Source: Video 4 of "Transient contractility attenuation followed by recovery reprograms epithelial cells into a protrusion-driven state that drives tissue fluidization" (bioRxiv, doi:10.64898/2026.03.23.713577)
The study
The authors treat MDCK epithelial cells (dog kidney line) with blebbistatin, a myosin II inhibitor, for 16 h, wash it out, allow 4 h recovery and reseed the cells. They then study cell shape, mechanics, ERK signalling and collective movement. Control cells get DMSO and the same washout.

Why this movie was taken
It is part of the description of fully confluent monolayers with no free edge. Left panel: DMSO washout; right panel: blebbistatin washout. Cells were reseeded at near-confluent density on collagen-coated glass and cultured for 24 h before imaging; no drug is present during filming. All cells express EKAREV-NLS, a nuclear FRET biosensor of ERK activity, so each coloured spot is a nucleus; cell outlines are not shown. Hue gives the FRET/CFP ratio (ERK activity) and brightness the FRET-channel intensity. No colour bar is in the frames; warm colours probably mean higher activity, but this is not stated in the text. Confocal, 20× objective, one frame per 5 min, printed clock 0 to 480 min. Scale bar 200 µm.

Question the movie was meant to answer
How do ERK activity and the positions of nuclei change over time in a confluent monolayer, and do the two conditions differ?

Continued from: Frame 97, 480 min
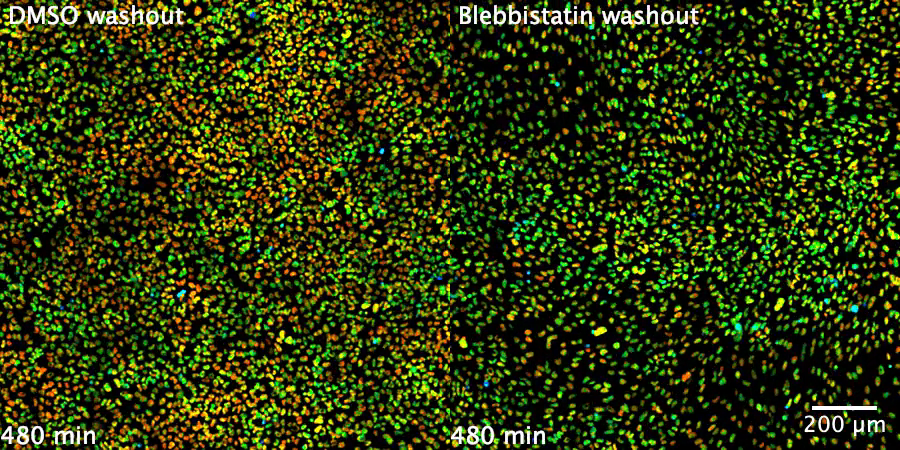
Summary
MDCK cells are coupled through junctions. In migrating sheets, other work shows that stretch and EGFR ligands pass ERK activation between neighbours (PMC8548211). Here, control cells stay nearly in place (about 40 µm net in 8 h) while ERK activity relocates in patches: one group relays up the sheet at about 6 µm/min from 265 to 295 min, and on average local rises spread outward at roughly 4 µm/min with no shared direction. The control sheet gains about a third more nuclei, probably through division, and ERK rises across it after 400 min.

After blebbistatin washout, cells flow collectively from the first frames, at about 0.4–0.5 µm/min and up to 1 µm/min in streams, roughly 150 µm net in 8 h. Opposed streams beside the sparse region develop into a circulation that turns below it, climbs its outer side and crosses its upper part. The region stays open until about 235 min, then fills, ending with about half again as many nuclei; the opposite upper corner and lower sheet lose over a third. The total count barely changes.

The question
The movie answers this well for positions. Flow directions in the treated sheet agree over about 200–300 µm and persist for hours; control motion is slow and changes direction from place to place and hour to hour. A separate field in the study's optical-flow movie shows the same contrast. For ERK the answer is softer. Both sheets fluctuate. Control changes are shared over a longer range and spread outward, whereas outward spread in the treated sheet is barely detectable, but its nuclei are smaller and dimmer, which adds noise. Overall activity differs mainly late, when only the control rises. Spacing explains little of a nucleus's ERK ratio in either sheet, so density alone is a weak explanation, although uneven seeding could help drive the flow. With one field per condition and no outlines, replicates are needed to tie either difference to past myosin inhibition.

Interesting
First, nuclei in the faster treated streams tend to align with the flow, which control nuclei do not. Two strongly elongated high-ratio nuclei shorten and ease once dense cells reach them (385–410 min), as if released from stretch. I am fairly sure of the alignment, not its cause. Membrane labelling and traction or laser-cut measurements could test it.

Second, the control grows denser and its ERK rises late, while the treated sheet does neither. Crowding might be expected to lower ERK, so a change in medium or in ligand release could be responsible. Cell-cycle reporters, fresh medium or EGFR inhibition at 400 min would test this.

Third, a giant control cell appears to enter mitosis at 135–140 min, fails to divide, collapses to a very low ratio by 190 min and is then lost, probably by death, while a neighbour divides normally. Another large control body changes ratio reversibly, so very low ratios do not have a single meaning. Histone and caspase reporters with z-stacks could separate these.

